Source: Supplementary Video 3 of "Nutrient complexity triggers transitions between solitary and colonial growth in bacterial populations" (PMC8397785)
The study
The authors grow the aquatic bacterium Caulobacter crescentus in microfluidic chambers fed either the polysaccharide xylan or its monosaccharide xylose, and track single cells by time-lapse microscopy. Each division gives a sessile stalked cell and a motile, flagellated swarmer cell.

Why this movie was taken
It displays lineage tracking in one representative chamber with xylan as the sole carbon source (0.05% in minimal medium, 30 °C). It is a processed segmentation, not raw fluorescence: each outlined object is coloured by descent. Cells traced by divisions to the same founder share a colour; cells whose division history could not be tracked are green (some lineage colours are also greenish). The strain is probably wild-type CB15 with a constitutive fluorescent protein; the caption does not specify. Single panel, black background. Chambers are 60 × 60 × 0.56 µm, holding cells in a monolayer; no scale bar. One image every 8 min; the printed clock runs from 0 to 17 h.

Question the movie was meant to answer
How do the number and position of cells from each founder change over time on xylan, and how are different lineages arranged relative to one another?

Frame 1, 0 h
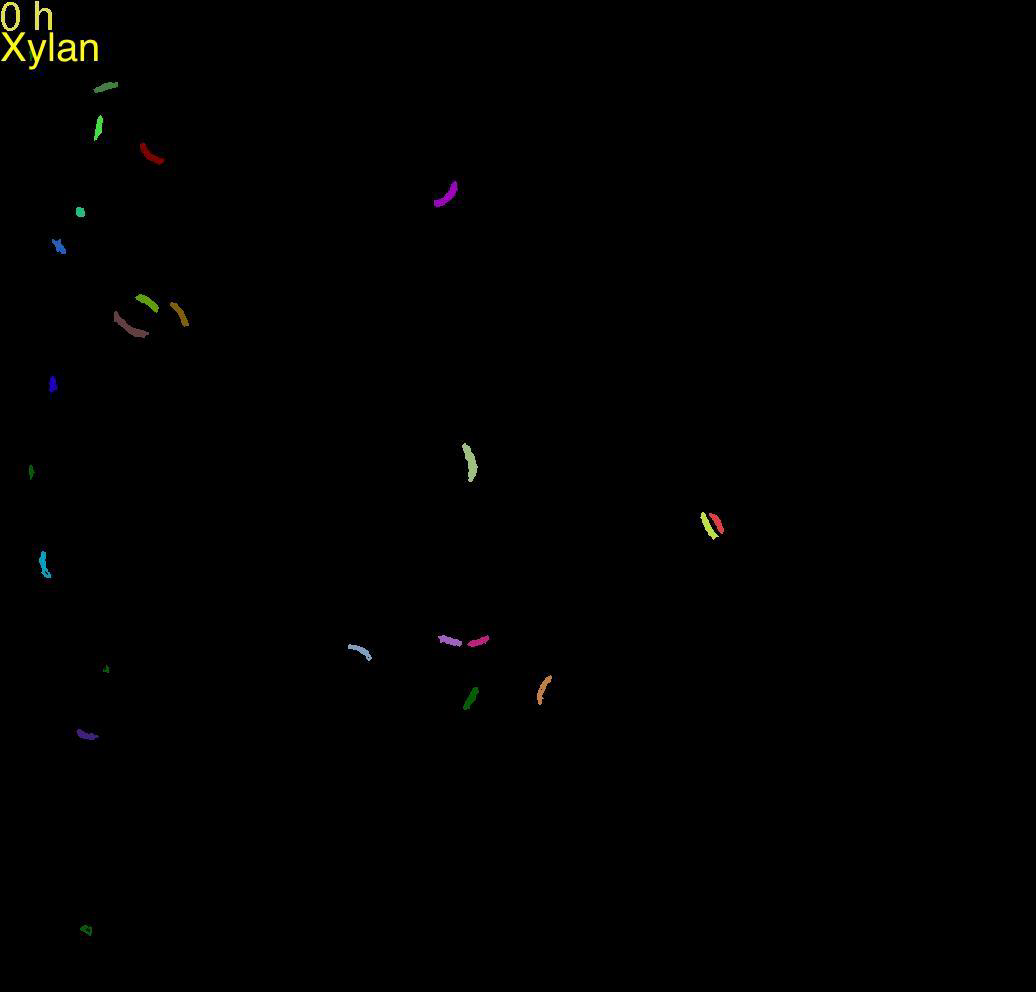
Caulobacter crescentus cells are starting a population on xylan, a polymer too large to import whole. In general, cells must cut xylan outside themselves with secreted or surface-bound xylanases, then take up the xylose and short oligomers. Because these products diffuse, a cell can lose them to flow or share them with close neighbours, so growth may depend on local density. Division pulls the other way: the stalked daughter can stay attached by its adhesive holdfast and soon divide again, while the swarmer can swim off and must differentiate into a stalked cell before replicating. The experiment asks whether descendants stay beside their founder, disperse or mix with other lineages.

At 0 h the population is sparse, with roughly twenty objects, a few of them untracked or only fragments. Most are single curved rods, the shape crescentin gives this species. Many lie loosely along one side of the chamber and much of the rest is empty, so most cells probably share few breakdown products yet. The longest rods may be nearing division. Two close pairs, one side by side and one end to end, carry different lineage labels, but tracking starts here, so they could still be sisters from an earlier division. Growth and motility cannot be judged from one frame.

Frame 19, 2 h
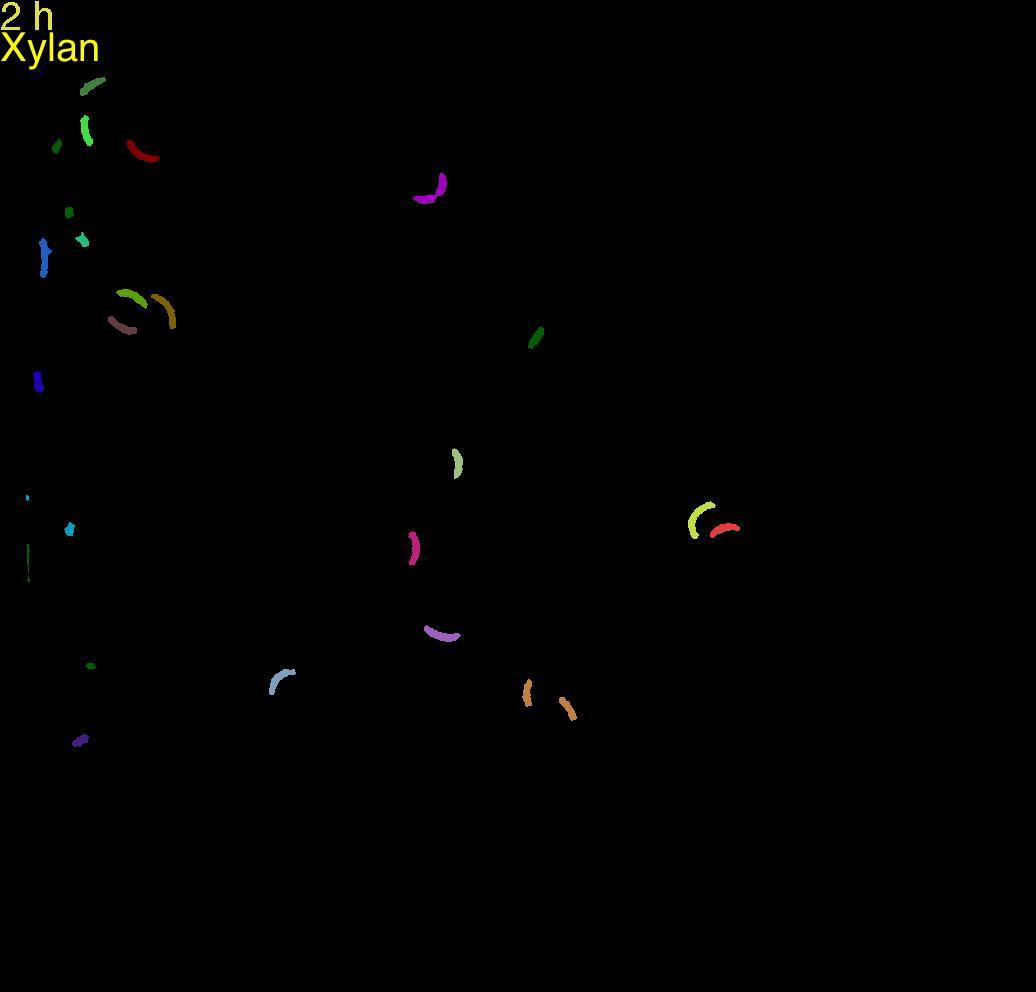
The founders are growing on xylan and have begun to divide, so they are getting enough sugar even at this low density. Several rods lengthen clearly, including both members of the close pair farthest from the crowded side. About midway the long central founder bends at its middle, as a constricting cell does, and splits. The two halves stay joined at an angle for roughly 40 min; then one daughter stays put while an unassigned cell appears about two cell lengths away, and several lengths farther 8 min later. It is very probably the sister, now motile. A founder in the group of three also splits and its sister disappears, so departures keep numbers near the starting level.

The remaining daughters are probably stalked cells held by their holdfasts, and the departing ones swarmers, though no stalk or flagellum is visible. Dispersal is not universal: another founder's two daughters separate by only about a cell length. The end-to-end pair has drifted apart, whereas the side-by-side pair pivots but stays together, perhaps tethered. The uppermost isolated founder now has a sharp mid-cell bend, suggesting imminent division.

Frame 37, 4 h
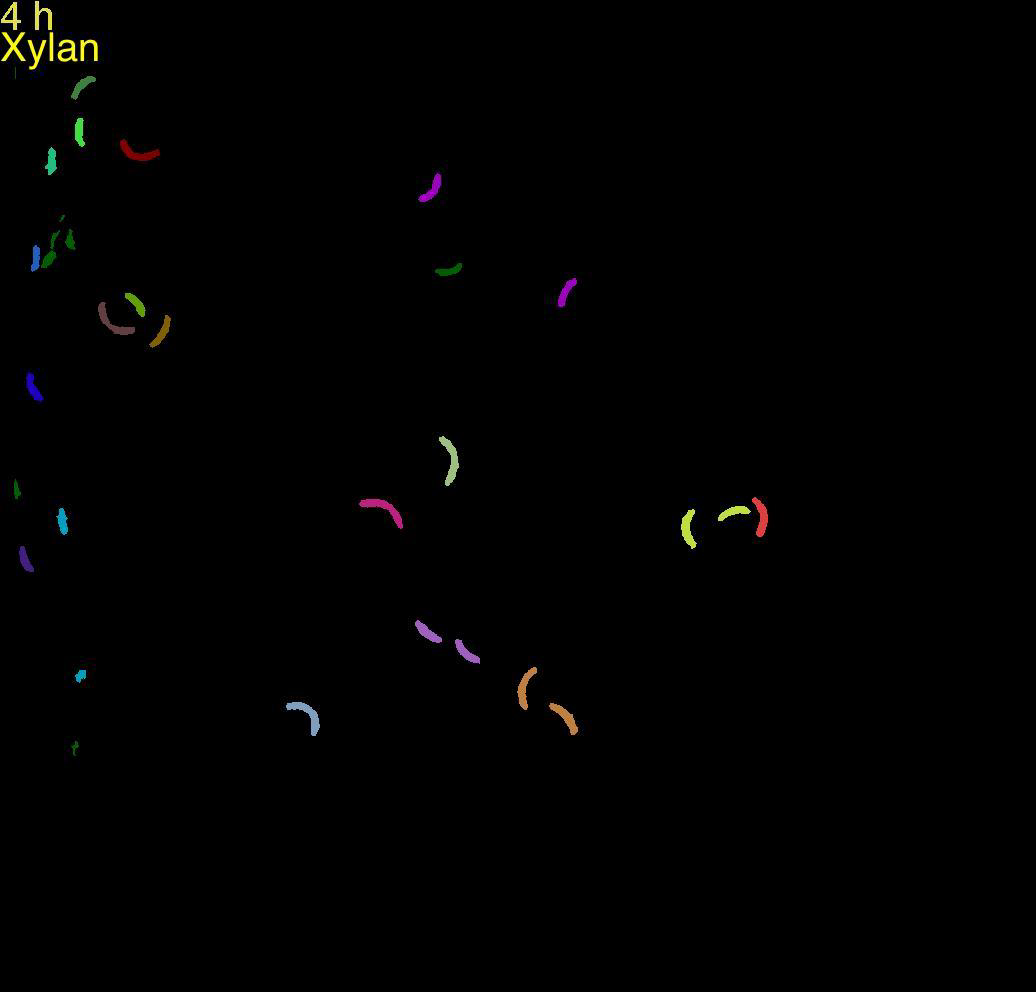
Division continues on xylan, and some lineages now keep both daughters, so the population is slowly growing. The uppermost isolated founder splits early, as its bend suggested. Its sister is probably the unassigned cell that first appears beside it, circles it for well over an hour and then drifts a few lengths away. The tracker instead gives the founder's label to a more distant cell, which is probably the central founder's departed daughter: it lies a short step from where that cell was 8 min before. This family label may therefore join two founders.

The long member of the side-by-side pair divides next, its second daughter settling between its sister and the other lineage. A lower central founder follows; its sister, temporarily unassigned, swings around it before rejoining the lineage label, so missing labels can hide kinship.

Retention is not general. Two members of the group of three and one cell above them each shorten, with no sister left beside them, probably having released swarmers. Two other lone rods reorient, then hold position and lengthen, consistent with one pole attached. Small, local kin groups are forming, but much of the chamber remains uncolonized.

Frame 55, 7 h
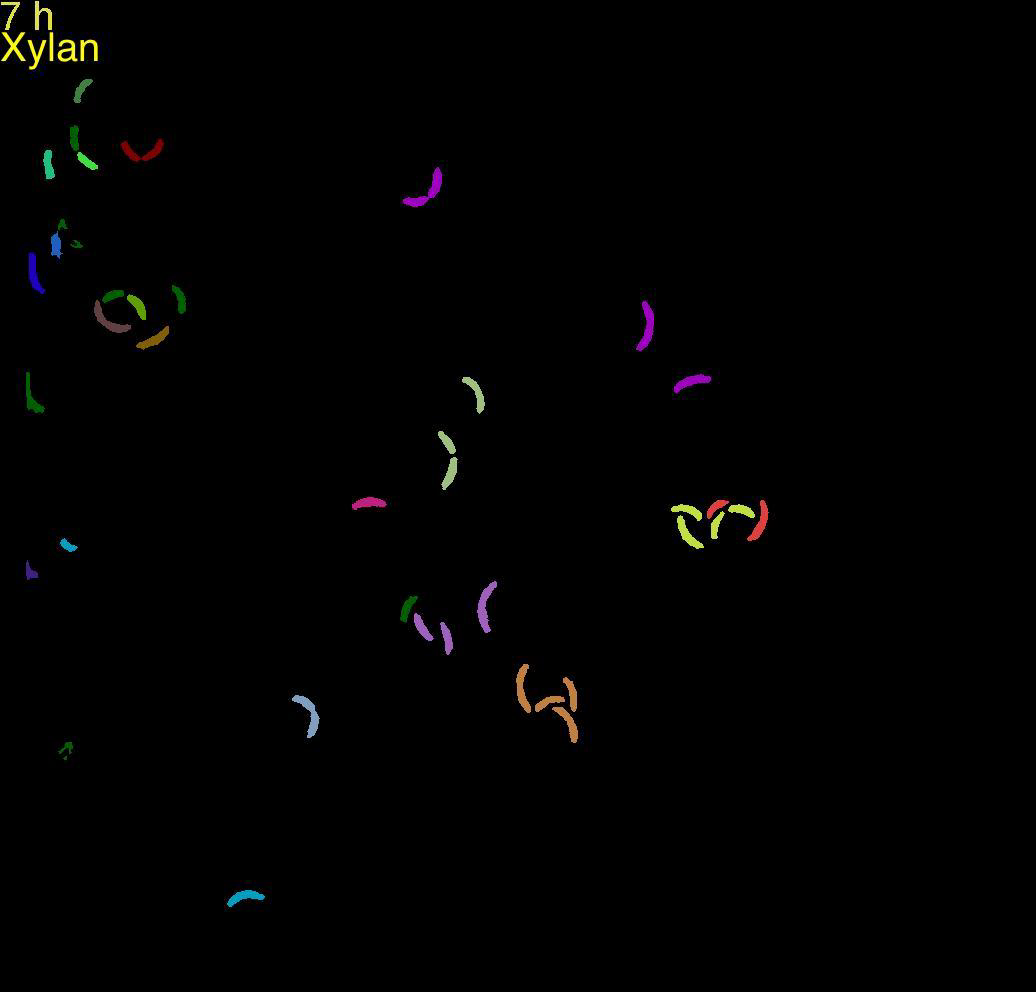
The population is now expanding mainly by local retention: several attached cells complete another division and keep daughters beside them. The lower central lineage goes from two to four cells. On the far side, the neighbouring lineages grow from two to four and one to two, and a daughter of the smaller one ends up between members of the larger. That group is therefore mixed by growth of adjacent founders, and its closely packed cells could share xylan breakdown products, although sharing itself is not visible.

Dispersal persists, and some of it can be followed. One central cell divides twice, nearly 2 h apart, and loses its sister each time while staying put, as expected of a stalked cell releasing swarmers. The isolated lower founder divides; its daughter stays end to end for about 16 min, then leaves and settles near the bottom. Its label points to a distant side cell, but the daughter already carried it while still beside its sister, so the label is almost certainly wrong. Wandering daughters seem to trade labels elsewhere too. The cell joining the distant relative credited to the uppermost founder is probably a second daughter shed by the central founder, while the new cell above the central founder is probably the uppermost founder's wandering daughter. Resettlement is therefore mixing families more than the labels show.

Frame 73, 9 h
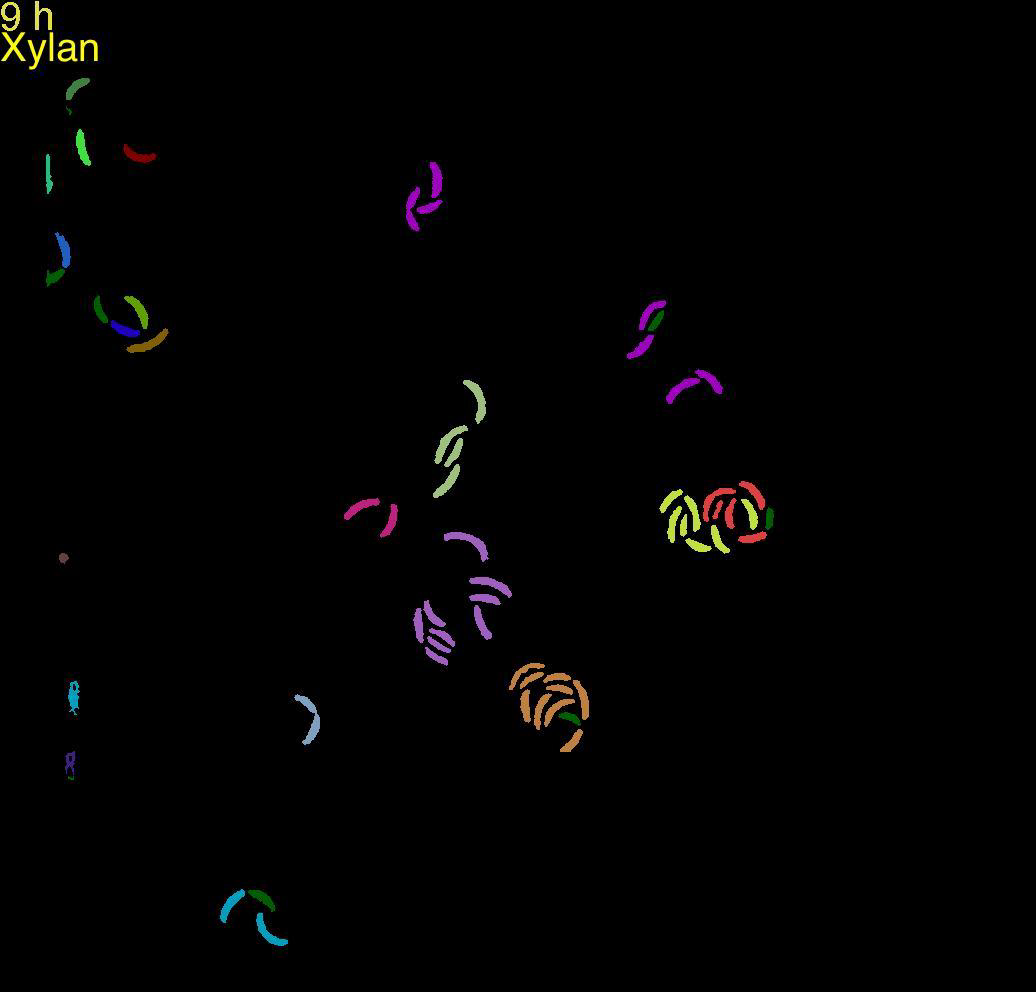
The population now expands mostly inside its established groups, because more daughters stay and begin dividing themselves. The lower central lineage grows from four cells to about eleven, counting one unassigned, as a compact patch of curved rods, and the neighbouring central lineage from about three to nine. The far-side lineages roughly double together, and one cell becomes enclosed as the other lineage divides around it, supporting mixing at the border of growing families.

Lone cells also grow: the isolated lower founder divides early, loses its sister, then regains length and bends again by the end. Retention may therefore explain the crowding as much as faster growth on shared xylan products. The lost sister probably does not go far. An unassigned cell wanders below the founder over the next half hour and stops beside the bottom resident before that resident divides, where it takes the resident's label. If that resident was also shed by this founder, the two are kin after all, gathered by resettlement. A lone central cell now keeps its daughter, while a founder above it sheds one.

The crowded side shows little net growth, with cells still leaving or failing to accumulate. Labels jump between cells there, so apparent lineage mixing is unreliable.

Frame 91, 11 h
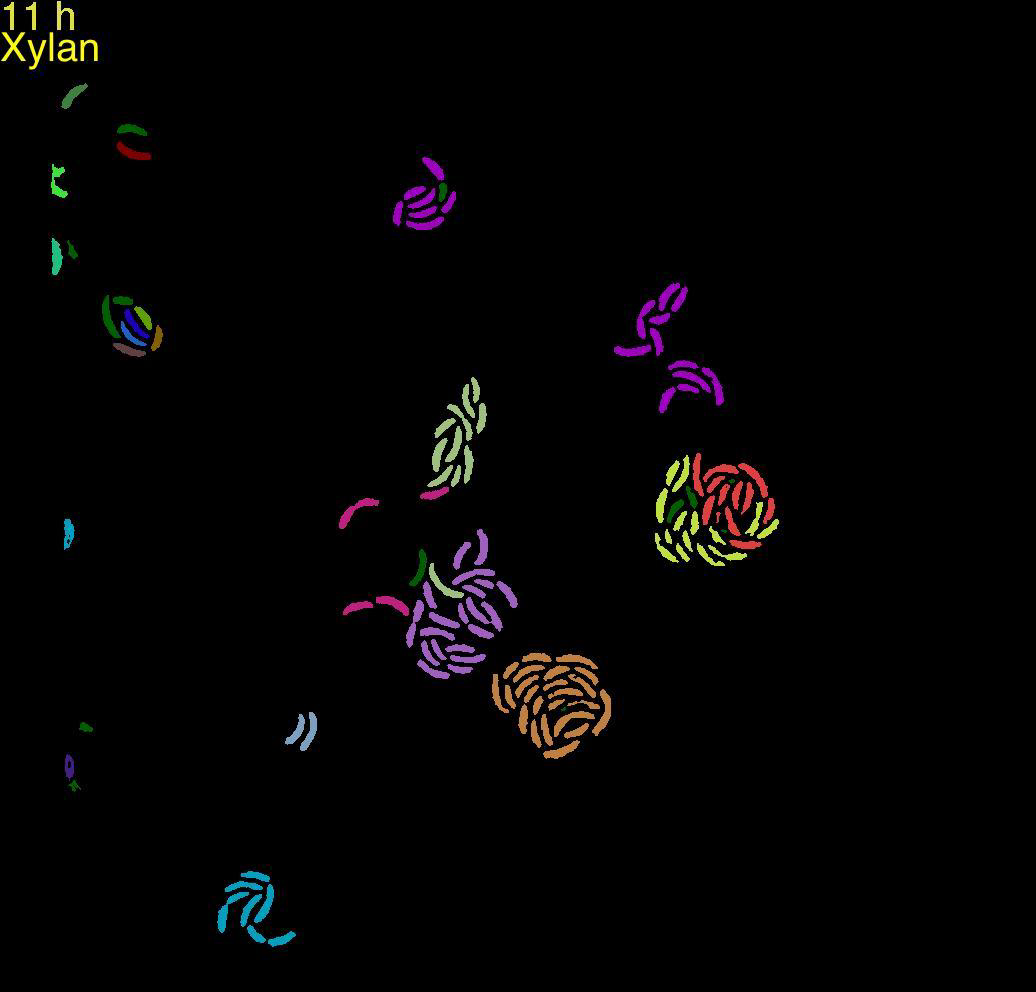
The established groups roughly double, mainly because more daughters stay and divide in place. The lower central lineage grows from about eleven to around twenty-five cells as a nearly single-lineage patch, while the neighbouring central lineage fills the gap between its subgroups. The isolated lower founder still divides twice about 1.5 h apart, losing its first sister but having the second alongside at the end. Crowding therefore isn't required for rapid division, although shared xylan products could still help.

Short-range resettlement now mixes families too. One cell of the central pair leaves its sister, stops against the neighbouring lineage and divides there; the remaining sister divides, and one daughter lodges beside the patch above. An apparent immigrant within the central lineage is less convincing: it appears just as the adjacent cell shortens, so it is probably that cell's mislabelled daughter.

On the crowded side, one cluster finally accumulates cells. Its many labels include jumps from distant cells and don't establish many founders.

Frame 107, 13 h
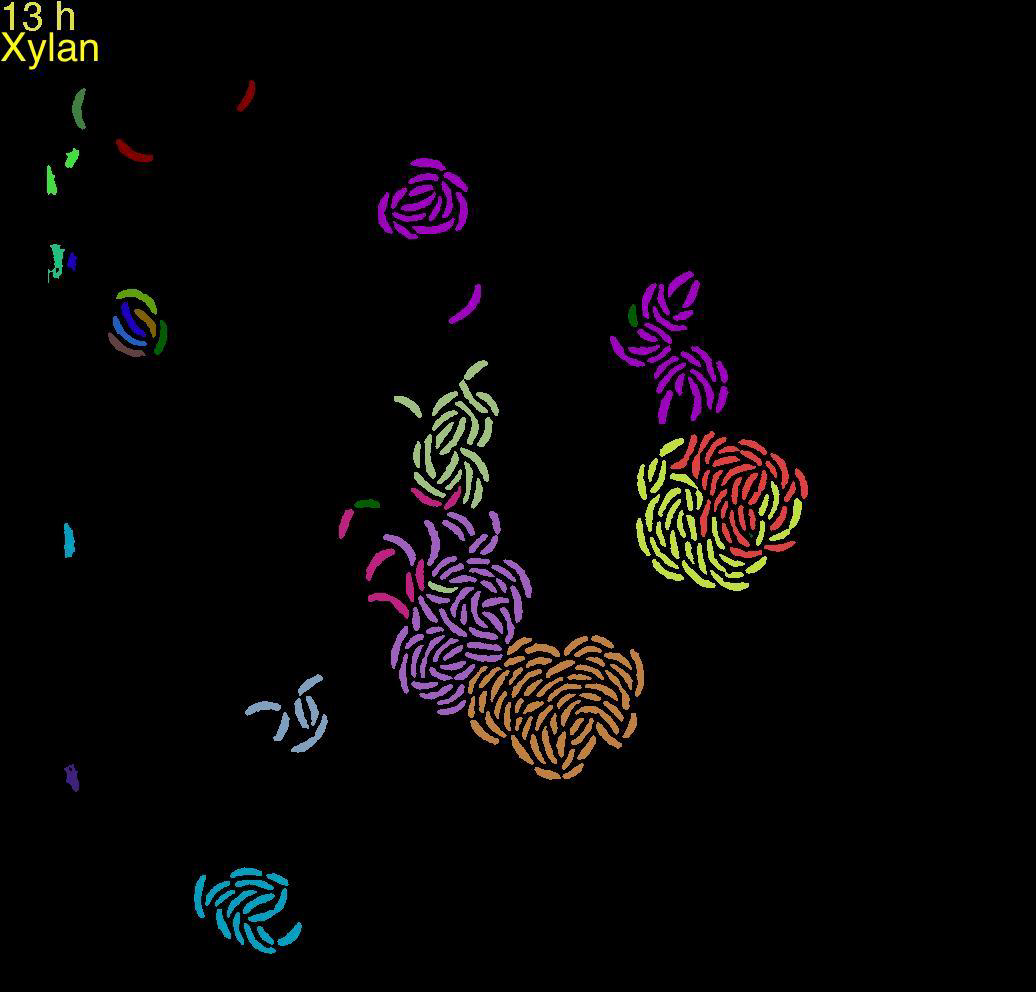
The established groups roughly double again, with no obvious slowing: total cell area outside the crowded side doubles in about 2.2 h, so even packed cells still obtain sugar from xylan. Dividing cells push the two largest central patches together by mid-interval, but the border stays sharp: growth presses lineages against each other without stirring them. In the far-side group both families expand as broad sectors, while a small wedge of one persists along the other's outer flank. Retained daughters are probably held by holdfasts or wedged in by neighbours.

The isolated lower founder's group grows from two cells to about six, so retention now extends to a formerly shedding lineage; however, an unassigned early arrival could be an immigrant.

Dispersal continues. Near the crowded side, a cell divides and one daughter moves several lengths away. A newcomer settles below the uppermost group and lengthens. Although it takes that group's label, it is probably a cell from the top of the pale lineage: an unassigned cell there vanishes just as the newcomer appears. The resettled central family divides between two larger lineages, creating mixed borders. The crowded-side cluster gains no cells, weakening the impression that it had begun accumulating.

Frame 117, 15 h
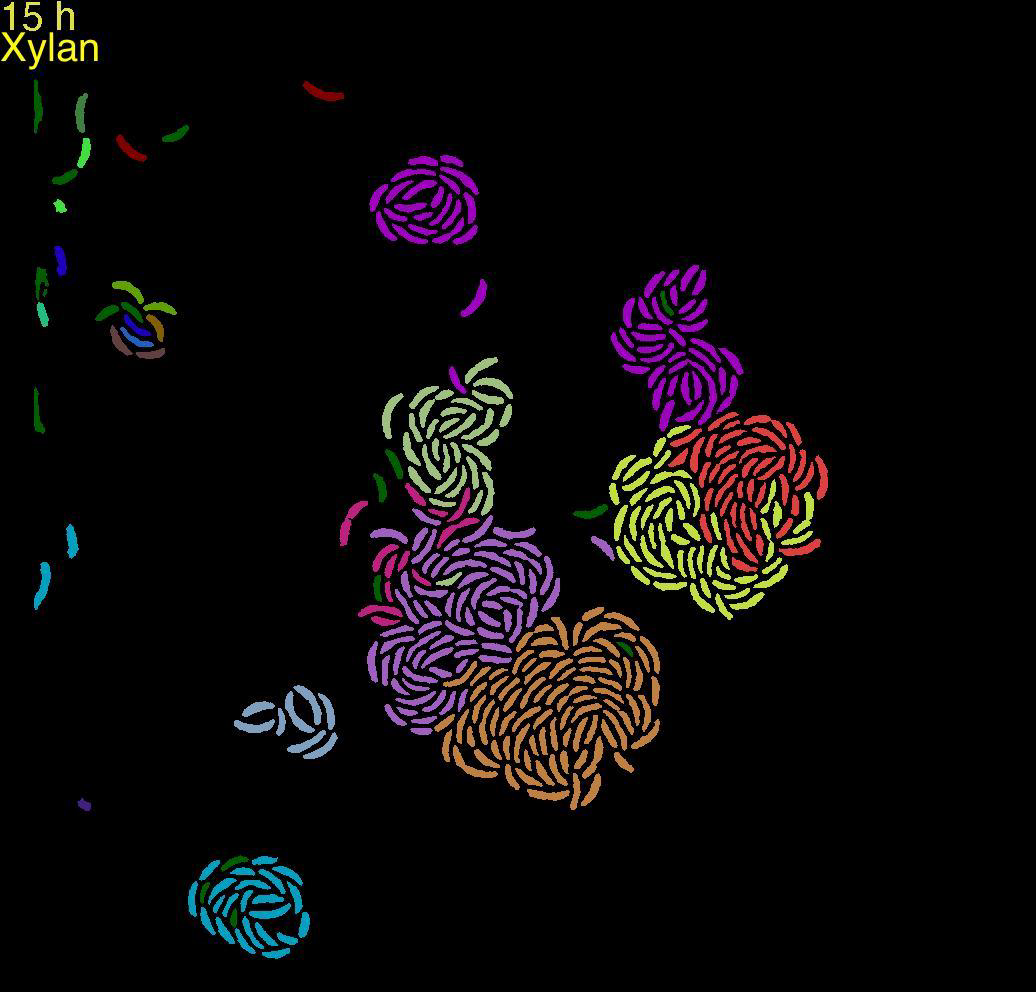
Retained daughters keep dividing on xylan, and every large group expands in just over an hour of recording (the clock shows only whole hours). The lower central lineage gains about half and the lowest group goes from roughly fifteen cells to the mid-twenties, so there is still no clear sign of sugar limitation from crowding. The two big central lineages press harder, and their border starts to interlock, but they don't mix. The far-side families also swell, nearly touching the group above. Unassigned cells inside patches mostly regain the local label, so they are not invaders.

Dispersal adds limited movement between groups. The newcomer below the uppermost group divides, and its sister is gone within about 8 min; an unassigned cell then appears against the uppermost group and leaves again. A cell on the pale lineage takes the newcomer's label, but it was already sitting there as a pale member, so it is not a settler. Late on, a cell leaves the larger central lineage, is midway across the gap 8 min later and then rests against the far-side group. An unassigned cell that had been beside the pale lineage arrives there too, so swarmers probably can cross between groups within minutes.

The crowded-side cluster rises from six to about nine cells, so the earlier accumulation was probably real.

